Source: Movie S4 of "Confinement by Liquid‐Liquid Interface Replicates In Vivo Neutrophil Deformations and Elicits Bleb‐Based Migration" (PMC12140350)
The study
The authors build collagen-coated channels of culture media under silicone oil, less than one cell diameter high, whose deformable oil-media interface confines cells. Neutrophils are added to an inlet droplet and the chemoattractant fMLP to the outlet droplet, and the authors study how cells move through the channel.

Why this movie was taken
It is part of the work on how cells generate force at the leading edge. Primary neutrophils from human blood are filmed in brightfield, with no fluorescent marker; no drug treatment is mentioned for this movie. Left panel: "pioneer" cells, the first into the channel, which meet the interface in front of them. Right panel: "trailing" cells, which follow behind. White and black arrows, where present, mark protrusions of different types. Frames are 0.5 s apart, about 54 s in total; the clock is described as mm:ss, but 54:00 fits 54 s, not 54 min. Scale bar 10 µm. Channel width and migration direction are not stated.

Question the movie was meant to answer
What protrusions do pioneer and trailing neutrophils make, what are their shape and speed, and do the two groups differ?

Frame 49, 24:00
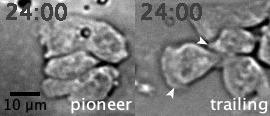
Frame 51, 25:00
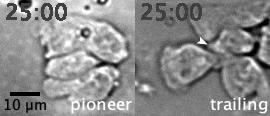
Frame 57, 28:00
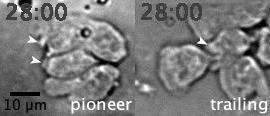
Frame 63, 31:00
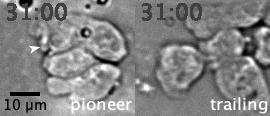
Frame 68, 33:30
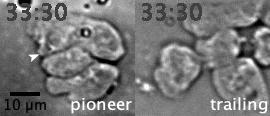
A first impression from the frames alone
A trailing cell makes a fast wedge, pauses, then moves its whole body into it. Seen: a pale wedge reaches about 2-2.5 µm in 1-1.5 s while the granular body barely moves. It holds until about 28:00, then widens as the body and rear advance about 2 µm by 31:00, and it becomes a blunt front. White arrows mark it as bleb-like. Inference: one protrusion may start as a pressure-driven bleb and be taken over by actin assembly. Mode would then be a switchable state of each cell rather than a property of pioneer or trailing rank. The cleft may provide the local confinement that triggers the bleb.

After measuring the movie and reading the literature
Follower neutrophil's quick wedge becomes a broad front
In one following neutrophil, a small pale wedge appears in about 1.5 seconds in the widening gap beside the cell ahead, its front then slows for about 4 seconds while the cell body keeps moving, and it then spreads into a broad front; what drives either step was not tested.

This rests on one protrusion of one cell. The tests that would decide its mechanism (actin and membrane markers, inhibitors, interface height, more events) cannot be run on an unlabelled movie, and the panel's other arrowed trailing events were not measured.

What is seen: the upper follower forms a small pale wedge in the cleft between its upper neighbour and the leader's tail. Grey level in its path rises from about 80 to 137 across frames 47-49, against noise of 2-3, and hardly changes when the nearby arrow disappears. On the cleanest row its front moves at 0.8-1.4 µm/s for 1.5 s; the leader's sheet peaks at 0.6 on the two rows of six that tracked. Against this, two neighbouring rows do not separate a fast step cleanly: a dim strip lay there already from about frame 42, and they give 0.39-1.18 µm/s during the step and mostly more before it. Part of the sudden wedge may be a thin edge filling in.

The first reader's sequence needs changing. The body does not wait: five of five patches keep moving throughout, though all five slow somewhat after the wedge forms. The front slows to about 0.23 µm/s at frames 49-57, then advances at about 0.67, again outrunning the body, on three of three rows. The second step is renewed frontal expansion. The cleft was widening before the event, in two of two column bands, which speaks against a narrowing gap as the trigger. Background-drift checks were not clean, although fixed stripes show no sideways shift.

The best reading is a bleb-like protrusion that persisted, followed by ordinary front advance; a thin edge becoming visible is a serious rival. The authors mark this wedge with their bleb-like arrow. A change from pressure to actin is untested. In two of three LifeAct movies of a cell line, actin-poor protrusions later fill or gain a rim, but the trailing example is slow, and one stretch of Movie S7 showed no return to an actin-rich front.

Little is new. Fig 6F shows trailing cells with non-zero bleb rates, Movie S7 is presented as a switch within a cell, and a review describes bleb stabilisation, cortex assembly and rapid switching. Neighbouring-cell tension is known to alter protrusion type in germ cells. Fig S11C-D, which show this experiment, could not be displayed. What remains is one timed, unlabelled example in a primary neutrophil.

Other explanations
1. A thin edge already in the cleft thickens, comes into focus or is uncovered as the leader's tail leaves. FOR: dim strip from about frame 42, rows 46-47 faster before frame 46, widening gap. AGAINST: three-frame brightening far above noise, and rows 42 and 44 jump. Likelihood 0.35 for the first step.
2. Two successive blebs with no actin takeover. FOR: the front outruns the body again from frame 57; blebs succeed each other in S6. AGAINST: the second advance is slower and lasts over 5 s. Likelihood 0.25 for the second step.
3. A narrow cleft triggers the bleb. AGAINST: the gap widened over the 6 s before, 2 of 2 column bands. Interface height is unseen. Likelihood 0.1.
4. Overlay, compression or drift artefact. AGAINST: little change when the arrow disappears, static stripes in x. FOR: unclean background-drift checks. Likelihood 0.05.

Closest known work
Nearest opened paper: PMC3989058 (review): blebs start without actin filaments, a cortex assembles, and in migrating cells forward movement often uses bleb stabilisation; cells combine blebs and lamellipodia or switch at once. Same kind of sequence, in other cells. Left as new: only one unlabelled instance in a trailing primary human neutrophil, with timing.
PMC12140350 (source, opened): marks this wedge; its sequel is not described in what I read.
PMC6805013 (opened): confined neutrophil-like HL-60 cells lacking WAVE advance by processive blebs; mutant cells, uniform confinement.
PMC10110502 (opened): cortical tension of neighbouring cells changes bleb frequency and the share of actin-rich protrusions in zebrafish germ cells; nearest to the neighbour idea, but not a gap trigger.
PMC7007555 (opened): pressure switches Dictyostelium to blebs within 10 s; cites bleb-pseudopod cooperation (Tyson 2014, PMC4136620, could not be opened).
PMC5614560 and PMC5051935: listed by search, not opened.

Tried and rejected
Rear contraction as driver: rear position depends on the row because the cell also moves down the image. A body speed-up during the wedge: one patch gave about 0.66 µm/s, five others 0.30-0.77, so only 'does not stop' is kept. Rows 46-47 for the fast step: contaminated by the earlier dim strip. Leader tracker on 4 of 6 rows: lost the edge. S5 as a direct match: too slow. Actin return after blebs in S7: not seen in the frames viewed. The other arrowed trailing events were not measured.

